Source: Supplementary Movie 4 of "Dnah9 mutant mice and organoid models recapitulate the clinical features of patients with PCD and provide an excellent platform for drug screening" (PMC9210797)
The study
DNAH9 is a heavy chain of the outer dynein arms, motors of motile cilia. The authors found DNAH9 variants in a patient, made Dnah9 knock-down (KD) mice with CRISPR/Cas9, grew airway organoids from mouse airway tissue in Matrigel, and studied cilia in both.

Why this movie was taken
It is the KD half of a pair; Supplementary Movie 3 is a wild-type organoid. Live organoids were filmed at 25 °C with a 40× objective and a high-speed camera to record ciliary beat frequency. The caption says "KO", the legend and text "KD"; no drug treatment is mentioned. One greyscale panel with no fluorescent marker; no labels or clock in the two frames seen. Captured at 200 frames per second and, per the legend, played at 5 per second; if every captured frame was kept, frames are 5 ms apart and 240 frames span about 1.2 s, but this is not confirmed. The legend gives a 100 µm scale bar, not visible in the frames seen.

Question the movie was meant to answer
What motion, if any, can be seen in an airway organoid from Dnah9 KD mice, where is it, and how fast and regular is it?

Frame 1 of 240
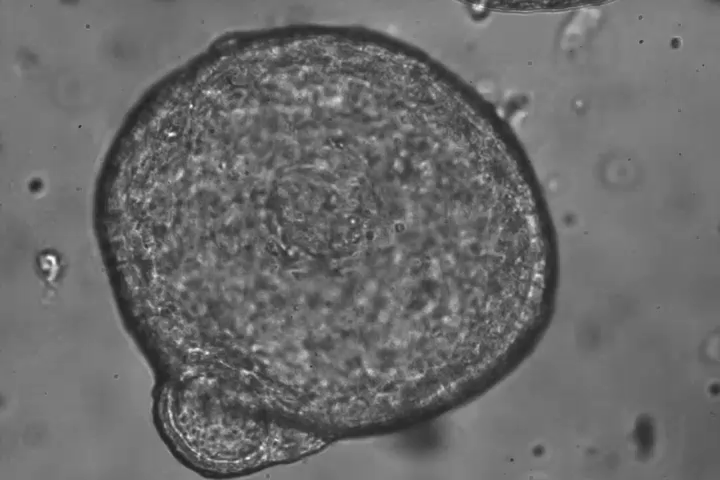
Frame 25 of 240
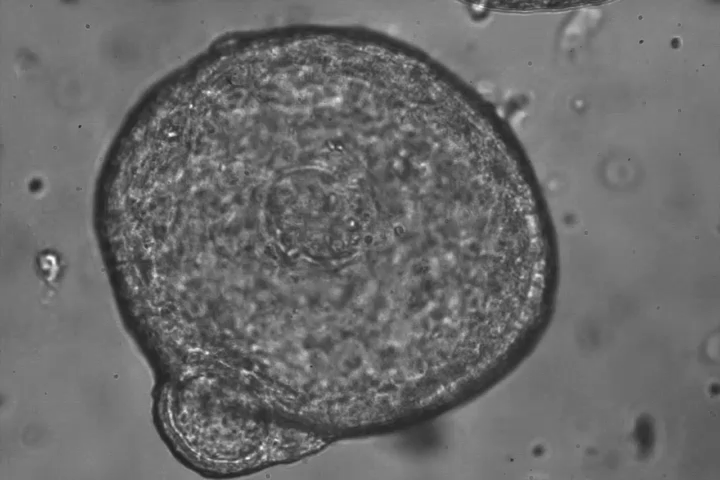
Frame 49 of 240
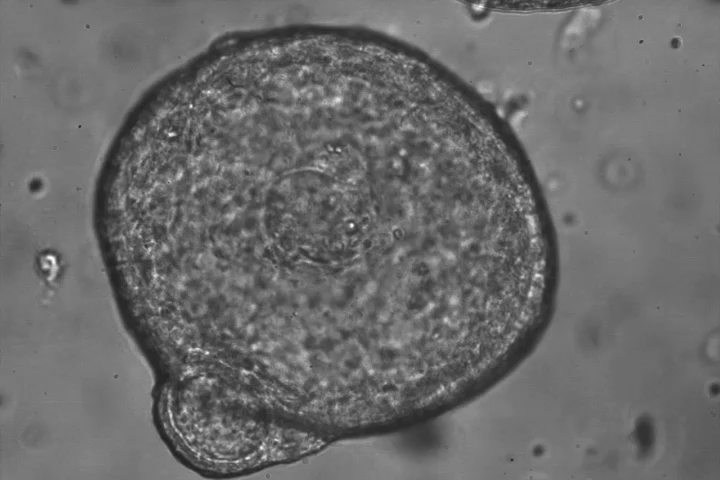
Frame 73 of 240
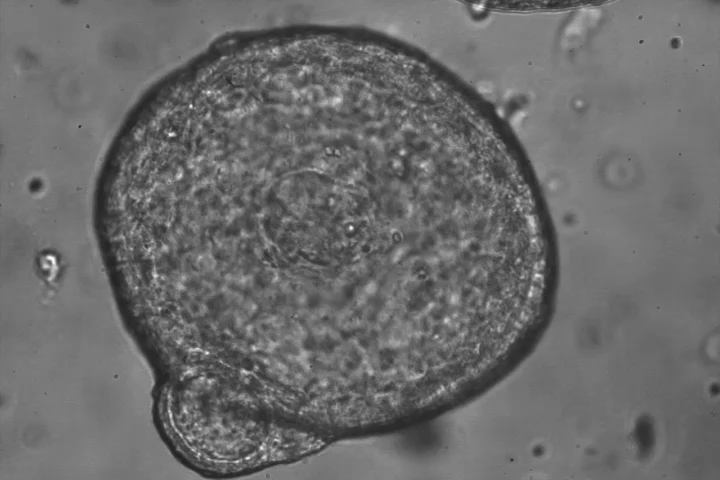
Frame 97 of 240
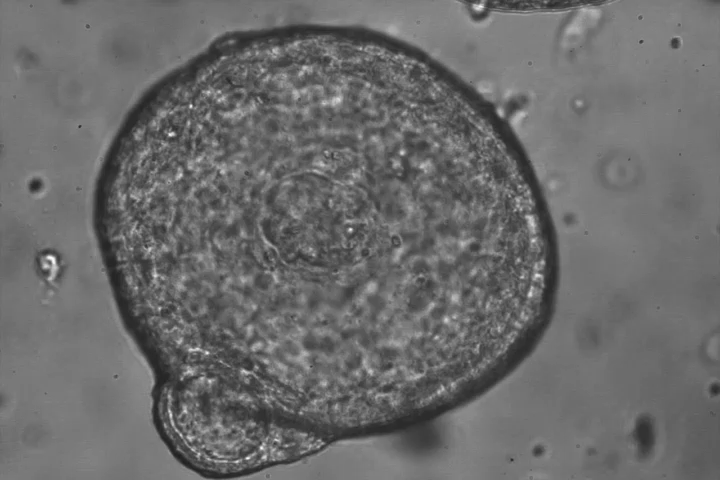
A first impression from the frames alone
Dnah9 knock-down cilia keep a fast, steady, wild-type-like beat in the organoid, unlike the study's knock-down nasal cilia. The notes record about 40 patches flickering every eight to nine frames with undiminished strength. That is mostly 21-25 cycles per second if frames are 5 ms apart, within the range noted for the wild-type organoid. The same notes put the study's knock-down nasal cilia near 4 cycles per second with weak motion. In human respiratory cilia DNAH9 occupies distal outer arms, so proximal outer arms and inner arms could sustain a beat. That alone does not explain why organoid and nasal cilia of the same genotype would differ so much. Possible reasons, all inference: incomplete or mosaic editing with unedited cells enriched in culture, a proximal-distal airway difference in DNAH9 dependence, different load or temperature, or a different frame interval in this file.

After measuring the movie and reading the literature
"Slow" mutant organoid movie shows fast, steady beating
In the one movie labelled as a Dnah9-deficient airway organoid, 54 of 60 flickering sites beat at 20-25 times per second (if the stated frame rate is right), no slower than in the one normal organoid movie, although the paper plots such mutant organoids at about 6 beats per second.

Three tests this claim needs could not be run: the clip's genotype, its raw timestamps, and a second KD organoid. What follows concerns one organoid of each genotype.

DNAH9 is an outer-arm motor of the distal part of motile cilia. The paper says Dnah9-deficient airway organoids beat more slowly than normal and cites this movie. The movie does not show that.

After removal of a 12-frame compression artefact, patches around the epithelial ring flicker every nine frames. Of 60 sites picked by flicker strength, 54 beat at 20-25 Hz at the stated 200 fps; the median is 22.5 Hz (bootstrap 21.9-23.1) and amplitude holds (last/first third 1.02). Autocorrelation agrees (lag 9) and a harmonic appears near 45 Hz.

Limits: that site test ignores frequencies below 8 Hz. Without high-pass filtering, most sharply peaked pixels in both organoids peak at the slow end (KD 1866 of 2731), probably from drifting contents. The ring spectrum shows no bump at 4-9 Hz, though 15% of active KD pixels carry more power there. Counting extrema gave about 40 Hz, which I attribute to noise and harmonics.

The normal organoid, measured identically, has 44 sites with median 21.5 Hz, wider spread (SD 9.0 against 1.8) and weaker flicker. 'Wild-type-like' holds for median rate only. Nasal KD tissue has one main patch near 4 Hz in ragged tissue, so fast KD beating repeats in 0 of 1 other KD movies.

The sharper conflict is with the paper's graphs: organoid KD about 6 Hz, WT about 14.5 Hz (Fig. 7C), KD 4.5 Hz in the drug experiment. Neither one shared frame-rate error nor swapping the movies reconciles them. Separate rates (about 55 and 135 fps) would; both clips are fast for room-temperature mouse airway (14.2 ± 2.4 Hz). The Fig. 5D time bar is impossible as labelled.

The likeliest cause (inference, about 45%) is a mislabelled or unrepresentative clip, although that leaves the fast WT clip unexplained. Truly preserved frequency without DNAH9 (about 25%) would fit the mild human defect, known here second-hand (primary papers unavailable). Wrong frame intervals are about as likely (25%). Mosaicism is unlikely given a genotyped germline deletion.

One title-and-abstract search found no correction, and a later paper repeats the reduced-frequency claim. The mismatch between clip and graph is solid at the stated frame rate; its cause is not settled.

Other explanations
1. Genuine near-normal beat frequency in DNAH9-depleted organoid cilia, with the plotted CBF too low or selected (about 25%). For: the movie; human DNAH9 loss is described as losing tip motility or subtle bending (second-hand); KD electron microscopy shows partial, distal loss of outer arms. Against: Figs 5E, 7C, 8E (n = 6, 10, 10; blinded per Methods); nasal KD movie near 4 Hz, agreeing with Fig. 5E; one organoid, genotype unverified. Beat amplitude and bend shape not measurable here.
2. Wrong frame interval in the organoid files (about 25%). For: both organoid clips come out faster than Fig. 7C and than mouse airway at about 24 °C (14.2 ± 2.4 Hz); no clock. Against: 6.2 Hz needs about 55 fps for KD while 14.5 Hz needs about 135 fps for WT, so the two files would need different errors; a shared error leaves KD equal to WT, not 2.3-fold slower. Movie 2's 4 Hz agrees with Fig. 5E at 200 fps, so the nasal files give no sign of a wrong rate there; but Movie 1's median over pixels (11 Hz, peaks 6-22 Hz) is below the plotted 15.5-21 Hz.
3. Mosaic or unedited cells (under 5%). Against: a defined 5,766 bp germline deletion genotyped by a single 496 bp band, near-zero organoid mRNA, a uniform 20-25 Hz. For: a faint residual western band and some residual ciliary DNAH9 staining.
4. Codec, drift or lamp artefact (under 2%): keyframe period 12, flicker period 9; patchy, with a harmonic.
5. Poor nasal tissue exaggerating the nasal-organoid contrast: the Movie 2 explant is ragged with debris and one main moving patch; WT nasal tissue is smooth. Not tested.

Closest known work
Nearest opened paper: PMC9210797 (source). Same movie, same claim area; it reports reduced CBF. Left as new: only that the clip disagrees with its own graph.
PMC9234165 (opened, passages): DNAH9 case report saying mutation mainly removes ciliary tail motility, not all motility. Same direction as preserved beating; human, no organoid and no frequency in the passages read.
PMC13743698 (opened, passages): describes human DNAH9 disease as mild with subtle bending defects, yet repeats the source paper's reduced mouse CBF without questioning it.
PMC9178357 (opened, passages): wild-type mouse airway CBF 14.2 ± 2.4 Hz at room temperature, 19.2 ± 7.2 Hz at 37 °C; individual cilia across all tissues 3-52 Hz.
PMC6288205 (Loges 2018), PMC6288320 (Fassad 2018): tried, not in the open collection; known only second-hand.
PMC8647008: search result only, human PCD airway organoids, not read.

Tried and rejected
Keyframe flicker as source (period 12, not 9). Duplicated frames (none). Drift (at most 0.15 px). A visible 4-9 Hz peak (none, but see the limits under observation). One shared frame-rate error or a simple WT/KD file swap (neither reconciles the movies with Fig. 7C). Lamp flicker as a clock (no top background line above 11 Hz). Sensor dust to test whether both organoid movies share a setup (correlation 0.11, inconclusive; nasal pair 0.93). Optical flow of lumen contents: centre 0.78 (KD) and 0.38 (WT) px per 12 frames, but background reads 0.20 and 0.17 and the ring less than background, so not interpreted. Counting extrema between keyframes gave about 40 Hz in both organoids; this disagrees with 22 Hz, and I judge that it counts noise and harmonics, without a separate test.

